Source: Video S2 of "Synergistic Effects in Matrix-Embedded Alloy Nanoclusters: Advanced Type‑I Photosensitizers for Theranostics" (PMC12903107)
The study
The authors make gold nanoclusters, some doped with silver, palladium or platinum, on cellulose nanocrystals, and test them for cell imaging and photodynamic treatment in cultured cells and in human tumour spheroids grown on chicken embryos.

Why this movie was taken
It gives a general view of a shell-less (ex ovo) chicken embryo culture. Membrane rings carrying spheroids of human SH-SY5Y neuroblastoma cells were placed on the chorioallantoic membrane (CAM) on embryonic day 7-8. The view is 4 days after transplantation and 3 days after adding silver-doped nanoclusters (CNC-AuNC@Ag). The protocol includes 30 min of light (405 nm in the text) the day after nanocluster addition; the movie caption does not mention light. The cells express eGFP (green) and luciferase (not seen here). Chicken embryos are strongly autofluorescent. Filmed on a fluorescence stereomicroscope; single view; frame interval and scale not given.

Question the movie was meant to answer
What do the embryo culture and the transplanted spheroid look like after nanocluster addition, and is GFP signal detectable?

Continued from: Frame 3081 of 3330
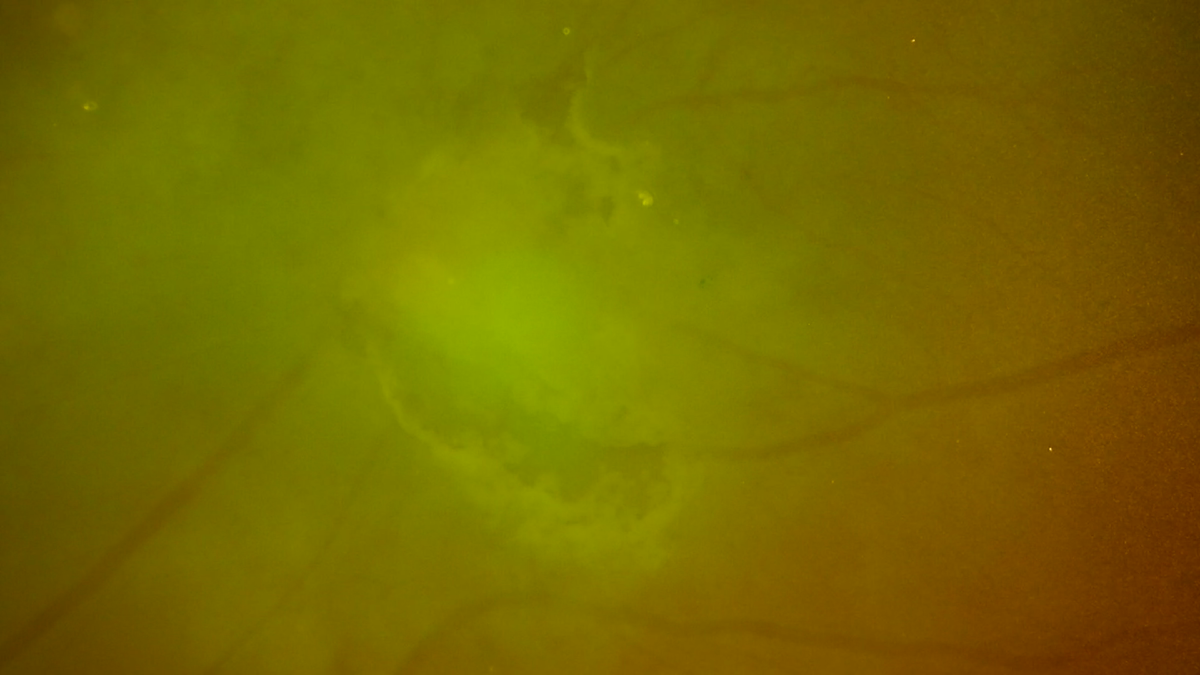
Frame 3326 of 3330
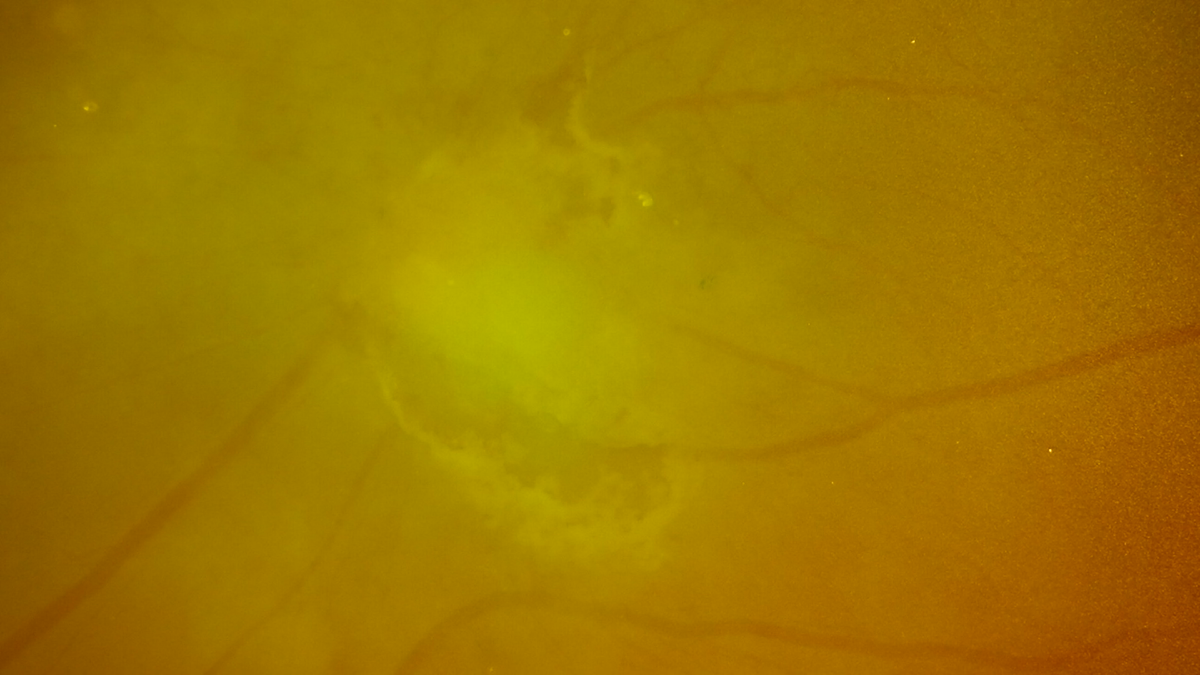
The graft and its host circulation show no clear physiological change through to the end. The added white light rises early and then levels off, while the CAM vessels stay on the same paths with steady widths. Thin branches above the graft and beside its lower rim stand out better because their haemoglobin absorbs more of this light, so they hold blood, though flow remains unproven.

The upper-margin patches now look brownish like the vessels, which supports a blood-rich zone, and they do not spread. The middle of the dark gap stays more olive than the trunks entering its ends, so I probably gave blood too much weight there; a fold, fluid or less fluorescent tissue fits better.

The core is still the brightest part of the graft, and its yellowing follows the lighting. Retained eGFP therefore remains likely. The untreated culture in Video S1 shows that such a glow also occurs without nanoclusters, but it is a single, unmatched embryo, so the two movies cannot show whether the nanoclusters harmed the tumour cells.

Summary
The embryo, about day 11-12, breathes through its chorioallantoic membrane (CAM). Allantoic vessels feed the CAM's capillaries, while yolk-sac vessels beneath probably carry nutrients. The same CAM hosts the human neuroblastoma graft. Early on (frames 25-280) the embryo itself moves: a lid-like edge over its eye rises and falls several times beneath a steady CAM. From about 150 to 967, the view moves from eye and body to yolk; CAM trunks keep their calibre without obvious bleeding. By 1387 the ring shows a pale, ragged mass, probably the spheroid, with vessels converging on it; closer views (1765-2024) show a fork around it and a reddish upper margin.

White light then falls (2024-2083) and darkness follows. By 2234 excitation reveals a glowing core, probably eGFP, which stays brighter than its surroundings to the end. From about 3010 white light returns and haemoglobin outlines the vessels again.

Apart from the eye movement, nearly all changes come from moving, zooming or lighting. Neither growth nor regression of graft or vessels was visible. Flow and heartbeat were not resolved, and frame interval is unknown.

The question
Partly answered. The movie clearly shows the culture's general appearance after nanocluster addition: a blood-filled CAM without obvious gross damage in the areas viewed (frames 1-967), an embryo that still moves (25-280), and a ring holding a pale, ragged, probable spheroid reached by host vessels (1387-2059). A GFP-like signal is detectable. The core appears within a few frames of excitation (2234), differs in hue from host autofluorescence (2248), and stays about 1.7 times as bright as the host through 3007 without selective fading; it remains distinguishable at 3326. The untreated graft in Video S1 differs from its host in hue in the same direction, which supports eGFP. Its identity is likely, not proven, without spectral separation or a GFP-free graft. Nanocluster effects, including killing, cannot be judged: Video S1 is one unmatched embryo filmed over brighter yolk, and there is no pre-treatment view.

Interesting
1. Host vessels converge like spokes on the graft, and one forks around it (1387-2059). Fine vessels also converge on small pale patches in the nanocluster-free Video S1, so nanoclusters are not needed for the pattern. The tumour may attract growth, or contraction may pull existing vessels inward. The pattern is clear; its cause is uncertain. Daily imaging of the same vessels, empty-ring and non-tumour controls, and VEGF-receptor inhibition could separate these.

2. The glow fills only part of the mass and is centred about a third of the bright core's width from the middle of the pale tissue, toward the lower rim (2024, 2248). The palest spot itself glows in a yellower, more autofluorescence-like hue. The clearest graft in Video S1 glows as a rounder, more even disc. eGFP-bearing cells may be confined or buried here, with the rest dead tissue, matrix or host CAM; whether treatment caused this is open. I am confident of the offset, less of its cause. Spectral imaging, then sections stained for human nuclei, GFP and cleaved caspase-3 in matched treated and untreated grafts, would test this.

3. The upper margin holds a diffuse reddish zone that looks brownish under mixed light (1786-2024, 3326). Dense or widened vessels seem likelier than leaked blood, with low to moderate confidence. Injected fluorescent dextran, flow imaging and sections, compared with untreated and unlit grafts, could distinguish perfusion, pooling and leakage.

